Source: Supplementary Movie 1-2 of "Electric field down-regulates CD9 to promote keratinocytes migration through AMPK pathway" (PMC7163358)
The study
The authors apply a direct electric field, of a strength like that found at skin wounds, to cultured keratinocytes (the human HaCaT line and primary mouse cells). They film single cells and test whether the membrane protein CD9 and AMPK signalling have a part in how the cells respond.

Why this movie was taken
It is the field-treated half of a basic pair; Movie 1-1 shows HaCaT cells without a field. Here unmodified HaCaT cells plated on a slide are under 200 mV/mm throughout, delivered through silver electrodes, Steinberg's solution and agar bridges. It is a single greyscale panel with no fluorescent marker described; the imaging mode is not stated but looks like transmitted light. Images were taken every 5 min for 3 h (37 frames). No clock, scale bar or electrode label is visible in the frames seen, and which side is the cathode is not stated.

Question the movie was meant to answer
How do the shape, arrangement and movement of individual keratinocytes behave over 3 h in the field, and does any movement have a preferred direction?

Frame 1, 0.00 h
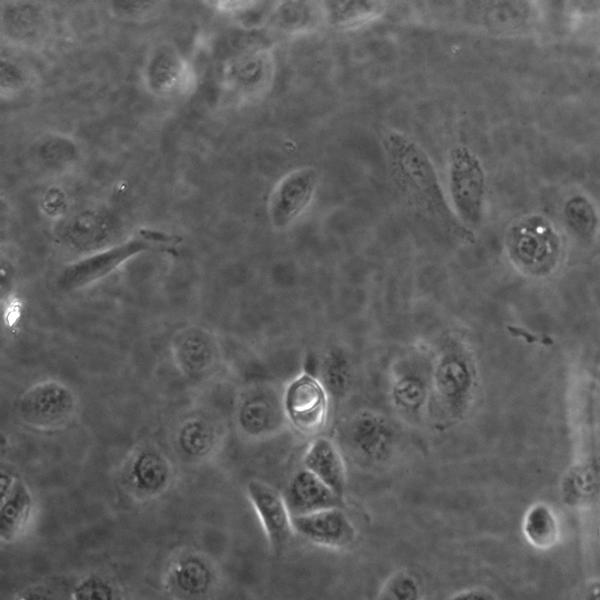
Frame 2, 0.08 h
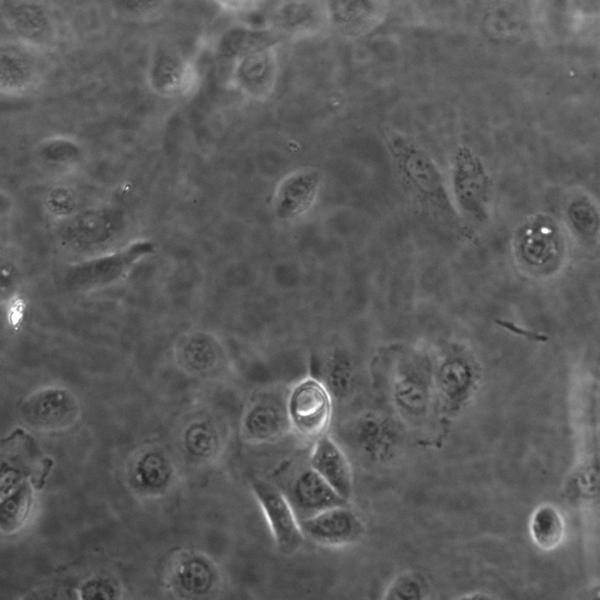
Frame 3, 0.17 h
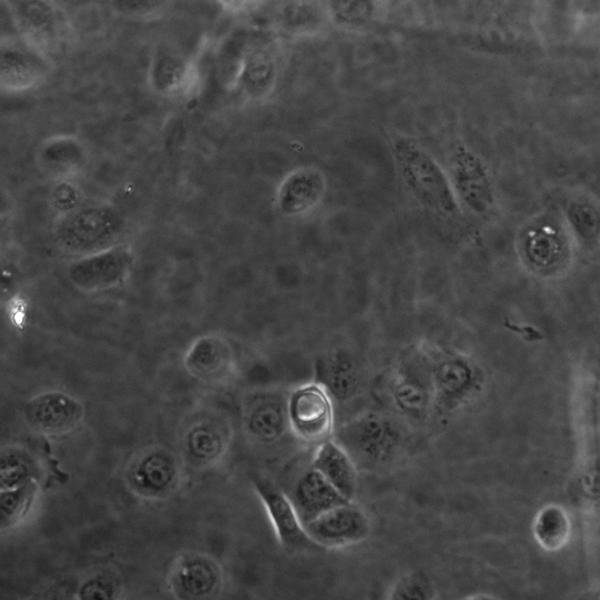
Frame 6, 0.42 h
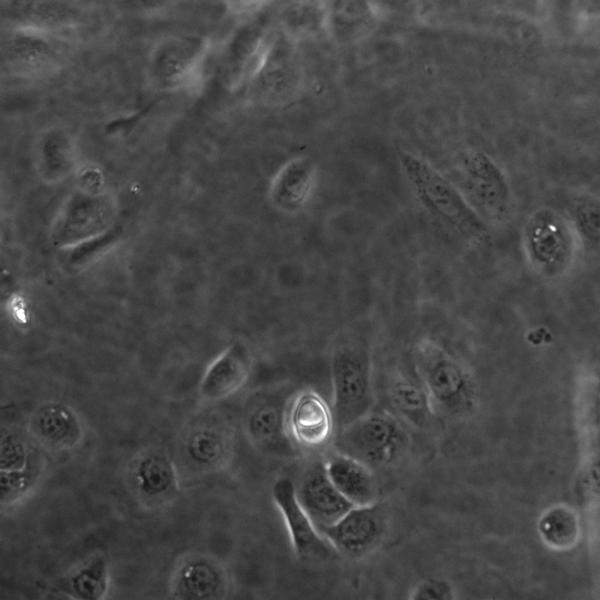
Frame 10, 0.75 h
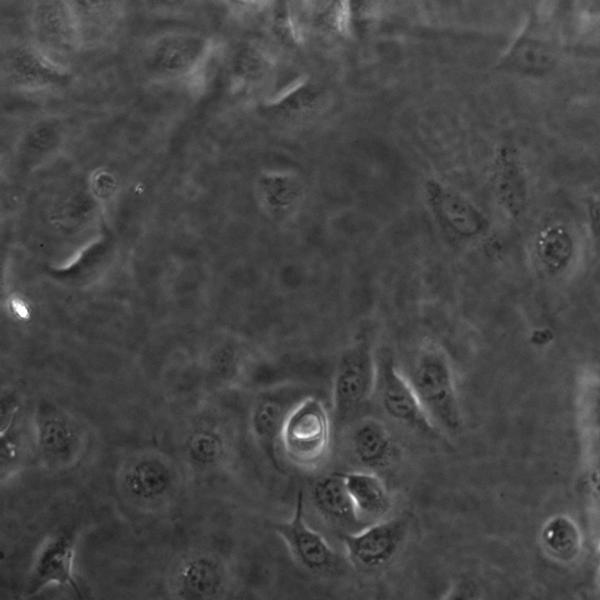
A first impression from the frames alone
A cell with a large inclusion crawls, rounds and probably divides, and one presumed daughter keeps the inclusion. Seen: a thick cell with a curved internal boundary and a phase-bright compartment spreads a skirt, crawls with the compartment toward its rear, rounds at about 1.83-1.92 h, constricts at 2.58 h and ends as two touching spheres. The bright body shrinks during the movie and ends as a small spot in the lower sphere only. Established: cell-in-cell structures and large vacuoles occur in epithelial cultures, and both can complicate division. Inference: if the compartment is an engulfed cell, this is a host that migrates and divides while digesting it. If it is a vacuole, it is a large organelle inherited by one daughter. Death with fragmentation is less likely but not excluded, because neither sphere re-spreads before the end.

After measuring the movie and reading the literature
Crawling skin cell with bright inclusion apparently divides
One human skin cell carrying a large bright body, possibly a swallowed neighbour, crawls for nearly two hours, rounds up and splits into two similar-sized balls; whether this is a completed division, and what the body is, was not tested.

The decisive tests cannot be made here: there is no DNA, membrane or death label, no depth, and the film ends 25 minutes after cleavage. What follows rests on one cell in one movie, with 0 of 5 other movies showing the same in the frames sampled.

One HaCaT cell stands out because a large bright body fills its upper half. It can be followed through all 37 frames. The body is about 25 pixels across, textured and irregular. The cell spreads a skirt below it and moves about 100 pixels down the image with the body at its rear. A dark spotted region beside the body looks like a displaced host nucleus.

At 1.83-1.92 h the cell rounds. It stays spherical for about 40 minutes, blebs, furrows at 2.58 h and becomes two smooth touching spheres. By one threshold method their summed volume matches the mother, and the same method balances in a plain dividing cell of Movie 3-2; other size measures in the same call do not balance. The volume ratio is 1.1 to 1.5. Division is the best reading, at about 75%. Death, failed division or exit of an inner cell remain possible, since chromatin is not visible and neither sphere re-spreads, whereas the plain cell's daughters began to within three or four frames. Whether the rounding is unusually long is unknown, because the frame interval of Movie 3-2 is uncertain.

Two parts of the first reading are weaker. The body's area drops in one step as the cell flattens and partly recovers, so digestion is not shown. And the body is lost among saturated rims for about 40 minutes. Later a spot of about 8 pixels is seen in the lower sphere only and fades to about 5. That it is the remnant is inference.

The body may be an engulfed cell or corpse (about 50%), a vacuole or another dense body. The nearest opened paper shows inner cells in vacuoles with a crescent host nucleus in adherent cultures, and states that similar findings were described in HaCaT. Dividing hosts with such bodies are known in mutant mouse brain, and division failure in hosts is cited elsewhere.

The source paper measures migration, CD9 and AMPK. The text searched, Figures 1 and 3, and the supplement text do not mention this cell; Figures 2, 4 and 5 were not opened. No link to the field can be made. This is one attractive example of a known kind of event, with its key identity unproved.

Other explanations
1. Fluid vacuole or dense storage body in a dividing cell (about 30%). For: one compartment with a sharp edge, size changing abruptly with cell shape. Against: textured, lobed, deforming outline. Phase contrast alone cannot decide.
2. Not a division: an inner cell exits and leaves two cells side by side (about 12%). For: exit is published, 4 of 13 MCF7 structures; the upper sphere appears where the body had been before rounding. Against: body 20-25 px earlier against about 31 px for the upper sphere (measured differently, so approximate); furrow with blebbing; volume ratio 1.1-1.5, where exit of a 25 px body from a 40 px sphere would give about 3 (calculated).
3. Death with fragmentation, or failed division (about 13%). For: strong blebbing at f31-32, no re-spreading by the end. Against: smooth, similar spheres by f34. The film ends too soon.
4. Body on top rather than inside (compatible with division). For: no depth information. Against: framed by the host outline and moving with it throughout f1-22. Not excluded.
5. Effect of the electric field: one cell, no matched control; untestable.

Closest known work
Nearest opened, PMC5624876: entosis in adherent A431 and MCF7 monolayers, 1.5-2% of cells, host nucleus crescent-shaped and pushed aside, degradation in 9 of 13 and exit in 4 of 13. It states similar findings in HaCaT, citing Garanina, Khashba and Onishchenko 2015 (not opened). Same: adherent host, internal body, displaced nucleus. Differs: host division not found in the passages read.
PMC9816111 (opened): dividing Pals1-mutant mouse cortical progenitors containing cell-in-cell bodies; body persists in 57% of cases, escapes in about 19%; mitosis 76 min with against 55 min without. Same: a dividing host carrying a body. Differs: labelled DNA and membranes, brain mutant.
PMC5505699 (opened): adherent epithelial hosts engulf mitotic cells; cites Krajcovic 2011 and Wan 2012 (not opened) that outer cells become prone to division failure.
PMC9102690 (opened): review; inner cells may divide or escape; both cells prone to aneuploidy.
PMC10907354 (abstract only): crescent host nucleus and large entotic vacuole.
Left as new: at most one unlabelled HaCaT example of a body-bearing cell that crawls, then apparently cleaves.

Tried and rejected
Steady shrinkage as digestion: not supported. Global focus jump at f12-13: not supported by the field index, though a lower-left patch index drifts between 1.1 and 2.8 over f8-23 and cells move through it. Half-maximum diameters: unstable with uneven halos (32 or 40 px for the same Movie 3-2 cell), so not relied on, although they disagree with the volume match. Longer rounding than a plain cell: withdrawn, because the frame interval of Movie 3-2 is uncertain (25 frames, legend 3 h). Inner-cell exit: disfavoured by size, not excluded. Searches for host division with inheritance by one daughter gave no direct match; cell-in-cell in HaCaT was missed by search and found through a citation.

